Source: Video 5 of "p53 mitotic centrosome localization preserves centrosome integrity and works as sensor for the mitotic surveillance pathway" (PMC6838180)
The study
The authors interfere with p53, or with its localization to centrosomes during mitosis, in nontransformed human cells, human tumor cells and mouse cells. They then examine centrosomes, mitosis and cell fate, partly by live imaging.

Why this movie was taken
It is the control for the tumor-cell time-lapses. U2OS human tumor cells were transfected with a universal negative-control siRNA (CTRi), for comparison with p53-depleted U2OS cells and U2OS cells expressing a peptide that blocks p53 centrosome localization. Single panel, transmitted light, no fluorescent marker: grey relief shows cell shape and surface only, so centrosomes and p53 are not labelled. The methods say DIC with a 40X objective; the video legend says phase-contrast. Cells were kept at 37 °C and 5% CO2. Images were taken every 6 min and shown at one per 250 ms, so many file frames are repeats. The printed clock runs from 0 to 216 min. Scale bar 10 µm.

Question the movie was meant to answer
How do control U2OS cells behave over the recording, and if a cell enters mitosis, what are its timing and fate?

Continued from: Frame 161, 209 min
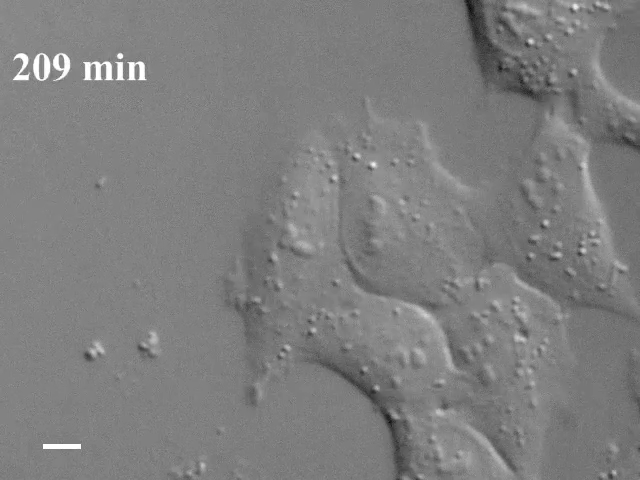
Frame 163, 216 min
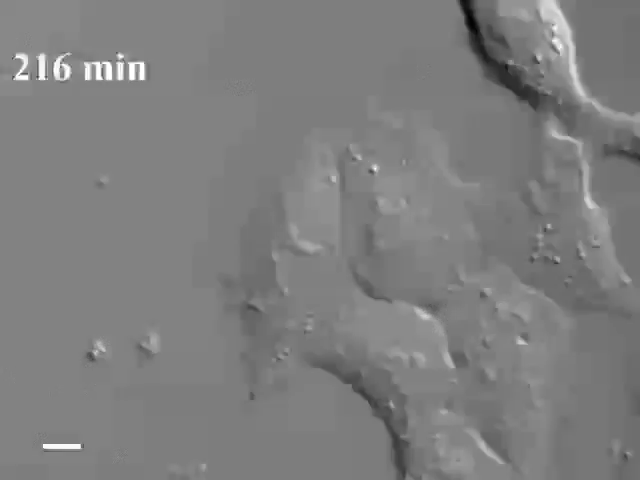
The large upper cell contracts again after its brief pause, drawing its body into a narrower, thicker, steep-sided form. Its flank on the side away from the daughters withdraws by about 7–10 µm, and its squared lower corner becomes a slant, while the side arm and the neck to the abutting neighbour persist. The neighbour's outer margin steepens with it, and a gap opens between that margin and the side arm, so the two cells now hold together mainly at the neck. Actomyosin tension against the remaining anchors would probably do this. Early mitotic rounding is possible again, but the cell is not spherical and the recording ends here.

All four daughters remain spread, with the seam around the inner daughter still traceable and the outer daughter's tail tip in place; compression hides finer edge changes. The control outcome is therefore two bipolar-looking divisions, 30–42 min from rounding to cleavage, with every daughter readhering and surviving 160–175 min without apoptotic blebbing. This fits intact mitotic function, but two cells cannot define the population, and p53, centrosomes, chromosome segregation and abscission remain unseen.

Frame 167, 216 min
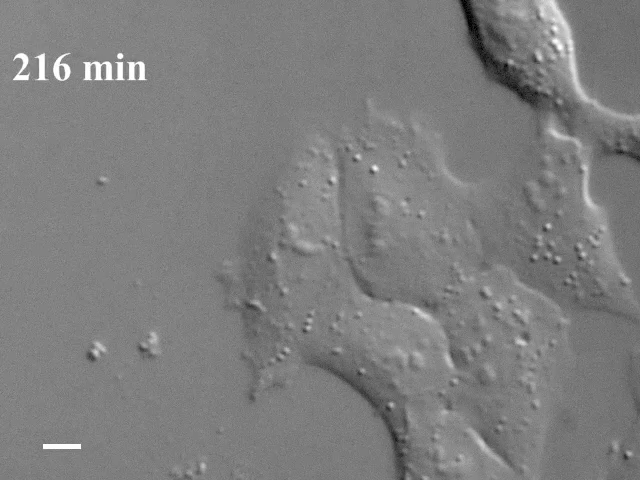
No biological time passes here: the clock stays at 216 min and only the compression clears, so sharper granules and edges are not cell responses.

The clearer view supports an interphase-like state in the daughters. The first pair's flattened daughter still shows paired oval bodies, probably nucleoli, and both the inner and outer daughters contain similar rounded bodies, though relief alone cannot identify them. The inner daughter's upper margin keeps a fringe and short spikes beside its concave flank, so actin-driven protrusion and tension probably coexist there. The outer daughter has a ragged free edge, as expected of local ruffling and retraction around adhesions. Even in this view no border separates it from the flattened daughter, although each keeps its own set of nucleolus-like bodies.

The upper abutting neighbour retains a thin lamella reaching the inner daughter, so that contact holds. The large upper cell is thick and granular but still elongated and anchored, leaving mitotic entry unproven.

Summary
U2OS cells adhere and spread through actin protrusion and integrin adhesions. In mitosis, they exchange this state for a stiff, rounded cortex that gives the spindle room. Two control cells completed this cycle. The lower cell began rounding by 6 min, was nearly spherical by 18 min, elongated at 36 min and had cleaved by 42 min. The central cell drew in its ends from 0 to 18 min while still flat, was rounding at 24 min, spherical from 30 to 48 min and cleaved by 54 min. Blebs during the first division mostly faded afterwards, probably as cortical tension evened out.

All four daughters readhered, starting within about 12 min of cleavage. They extended lamellae and unstable processes, and by 156 min the two families formed a nearly continuous low sheet. A seam around the inner daughter stayed traceable, but by 209 min no border could be followed between the outer daughter and the first pair's flattened daughter. From 203 min the large upper cell retracted and thickened, but it had not become spherical when recording ended at 216 min.

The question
Control cells entered mitosis, divided in two without visible delay and produced surviving daughters. Rounding to first visible cleavage took 36–42 min in the lower cell (0–42 min frames) and 30–36 min in the central cell (18–54 min frames), each uncertain by one interval. All four daughters remained spread, without apoptotic blebbing, to 216 min, or 160–175 min after cleavage.

The movie answers clearly for these two cells, but only partly for the control population. It cannot show p53, centrosomes, spindle poles, chromosome segregation, abscission or later arrest, and by itself it tests no effect of p53 loss. In the companion p53-depleted U2OS movie, the one cell followed also furrowed into two bodies, at 59 min, but was a single body again by 108 min. Against that cell, the contrast lies less in reaching a furrow than in these control daughters readhering as separate cells.

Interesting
1. The central cell's daughters reoccupy their mother's footprint. The outer daughter's tail tip returns to within about 1 µm of the mother's lower tip (0, 83, 216 min), although the mother had left that spot before she rounded, and the inner daughter's upper spike lies near her upper edge. In other cells, retraction fibres guide daughters back over the mother's footprint (PMC7614879). The match is fairly convincing, the mechanism here a guess. Imaging active integrin and membrane, or severing fibres by laser, would test it.

2. The two cells rounded within about 12–18 min of each other. They could be sisters sharing cell-cycle timing, but chance is equally plausible, so confidence is low. Longer lineage tracking with a FUCCI reporter would separate these.

3. The first pair's flattened daughter keeps a smooth concave free edge and a raised seam against the inner daughter (186, 216 min), while its border with the outer daughter cannot be followed. This could reflect a tensed actomyosin arc and cells lapping over one another. The shape is clear, the cause uncertain, and fusion with the outer daughter cannot be excluded from relief alone. Myosin II imaging with laser cuts would test tension, and confocal membrane and cadherin imaging would distinguish overlap from junctions or fusion.

